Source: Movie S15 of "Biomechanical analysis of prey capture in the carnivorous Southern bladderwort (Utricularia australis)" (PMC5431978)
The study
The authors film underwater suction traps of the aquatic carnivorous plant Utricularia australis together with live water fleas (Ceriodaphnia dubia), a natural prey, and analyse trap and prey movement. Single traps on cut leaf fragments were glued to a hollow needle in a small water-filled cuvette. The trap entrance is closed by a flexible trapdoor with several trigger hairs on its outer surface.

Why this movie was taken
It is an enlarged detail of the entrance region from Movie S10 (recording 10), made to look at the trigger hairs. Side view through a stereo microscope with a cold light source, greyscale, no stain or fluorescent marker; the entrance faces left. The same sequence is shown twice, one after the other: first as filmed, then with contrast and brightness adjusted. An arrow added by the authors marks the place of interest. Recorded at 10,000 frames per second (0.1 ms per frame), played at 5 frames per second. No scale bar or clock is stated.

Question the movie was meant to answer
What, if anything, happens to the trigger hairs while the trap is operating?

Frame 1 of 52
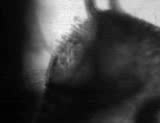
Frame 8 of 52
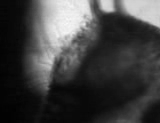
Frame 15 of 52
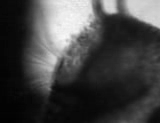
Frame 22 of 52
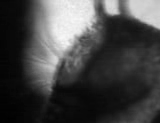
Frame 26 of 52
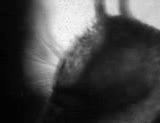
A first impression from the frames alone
Trigger hairs reappear and sweep toward the lower lip in about half a millisecond as the door recloses. Seen: with the dark band (most likely the door) still inside, no clear fan of threads stands outside the mouth. The band reaches the rim at about 0.4-0.5 ms. Fine lines then appear, shift toward the lower lip and hold their course from about 0.9-1.0 ms. In frames 33-35 the authors' arrow follows this movement. Known: in bladderworts, buckling folds the hairs against the door and unbuckling unfolds them. Inference: the hairs are carried passively by the door's return and end the cycle standing out again, so their position is restored mechanically long before the pressure is pumped back. The prey is already inside, so this is not the trigger event.

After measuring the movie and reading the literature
Bladderwort trigger hairs unfold, overshoot, then swing back
As a bladderwort trap's door shuts after swallowing a water flea, its bent trigger hairs flick back out within about half a millisecond, as the authors report, but they then swing slowly back the other way for several more milliseconds instead of standing still.

A bladderwort door carries a few stiff trigger hairs that must get out of the way when it buckles and swings in. The finding says that on reclosure they reappear, sweep toward the lower lip in about half a millisecond, then stay put with their position restored.

What fails first: they do not stay put. In S10, the full recording behind S15, the main thread turns round and drifts up, away from the lower lip, from about -3 to +20 degrees over ten milliseconds. A straight-line fit did not show clean rotation, but the thread's height rose 8-11 px with a time constant of 2-3 ms while the trap walls moved under half a pixel vertically. Full restoration could not be tested, because prey hides the set posture.

The first half is real. The dark band, probably the door, stops at S15 frames 4-7. Lines are almost absent with the door open and appear just after. In the authors' enhanced copy a kinked line moves down at frames 32-34 and is a fan from 35.

Counts: threads reappear at reclosure in 5 of 5 movies opened, counting S10 itself. The later upward drift shows in 4 of 5, from three traps: S10, S4 (same trap, other firing), S6 and, slower and weaker, S7. S2 was too faint. The fast downward sweep before the reversal shows in only 2 of 5; S6 is the clearest, with curved hairs at frames 422-423, straight and low by 426-427, then slowly rising.

The best explanation is ordinary: hairs bent during suction straighten and are swung out as the door un-buckles. The paper says so of this very movie, 'from a kinked state back to a straight state during door-re-closure', in three captures, and suggests joints between cells as hinges. A 2015 review pairs unbuckling with unfolding of the hairs. Purely passive carriage omits the bending. That the door carries the hair bases, and what drives the slow return (door bulging, elastic settling or moving water), is untested here.

Figures 1 to 4, S8 and S9 plot prey and door phases or show anatomy, none a hair time course. A comparative study already notes that in some other species hairs do not regain the set posture at closure.

What is left as new is the slow return swing and an extra event, CE 06, not on the authors' list. It is modest: three traps, compressed video, no known cause. The core is in the source paper.

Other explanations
1. Rigid carriage by the door alone, no bending of the hair (the reader's 'carried passively'). For: timing with the door band. Against: kinked line in S15 frames 32-33 and curved hairs in S6 frames 422-423; the authors' own reading. Contributes; about 12% as the whole story.
2. Flow or refractive streaks. For: low contrast, no visible bases in S10. Against: persistence at least 10 ms and recurrence in 5 of 5 movies; S6 hairs are sharp. About 2%.
3. Stationary bristles revealed by light or focus. For: some faint lines near the lower lip are always there; an upper steep line resembles one before firing. Against: the thread moves 8-17 px while walls move 0.6 px or less. About 3%.
4. Compression artefact. For: S10 keyframe at 133. Against: progressive motion in the adjusted half and in S6. Affects timing by a frame or two.
5. Late drift as whole-trap recoil or local water motion after recoil. Against recoil: trap translation reverses while drift stays upward, and walls in S4 are nearly still. Water dragging the hairs is not excluded. About 10%.

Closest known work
Nearest: PMC5431978 (source, opened): same event, movie and phase. Left as new: time course and upward return swing, and a further event (CE 06).
PMC4717191 (opened, passages): door recloses by 'unbuckling and concomitant unfolding of the trigger hairs' within 0.5-300 ms; door after suction rests nearer the outer border. Same mechanism; no hair angles in passages read.
PMC5608911 (opened, passages): in some non-aquatic door types 'trap door and trigger hairs do not yet regain the initial posture' on closure. Already makes incomplete restoration known; no millisecond settling in passages read.
PMC3103537 (opened, passages): spontaneous firing; no hair kinematics there.
Vincent et al. 2011 on door kinematics: cited by these papers, not opened.

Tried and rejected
Straight-line fit of the S10 thread: slope wandered -15 to +7 degrees, so rotation was not confirmed by this method; its y at x = 55 still went 63.9 to 53.7. Column tracks at S10 x = 52, 66, 70, 74, S4 x = 85, 90 and S7 x = 14, 26 jumped or failed. S4 wall shift of 10.8 px was a mis-lock, re-measured as -0.2 to -0.36 px. S7 control lines jittered 2.7-6 px. S6 automatic tracks jumped between the two hairs at x = 50-62; x = 66, 74 and 78 ran more smoothly. S2: a streak moves at about frames 120-132, too faint to follow. Pre-firing posture comparison: undecidable behind the prey. No repeated or spliced frames apart from the intended join at 26/27.

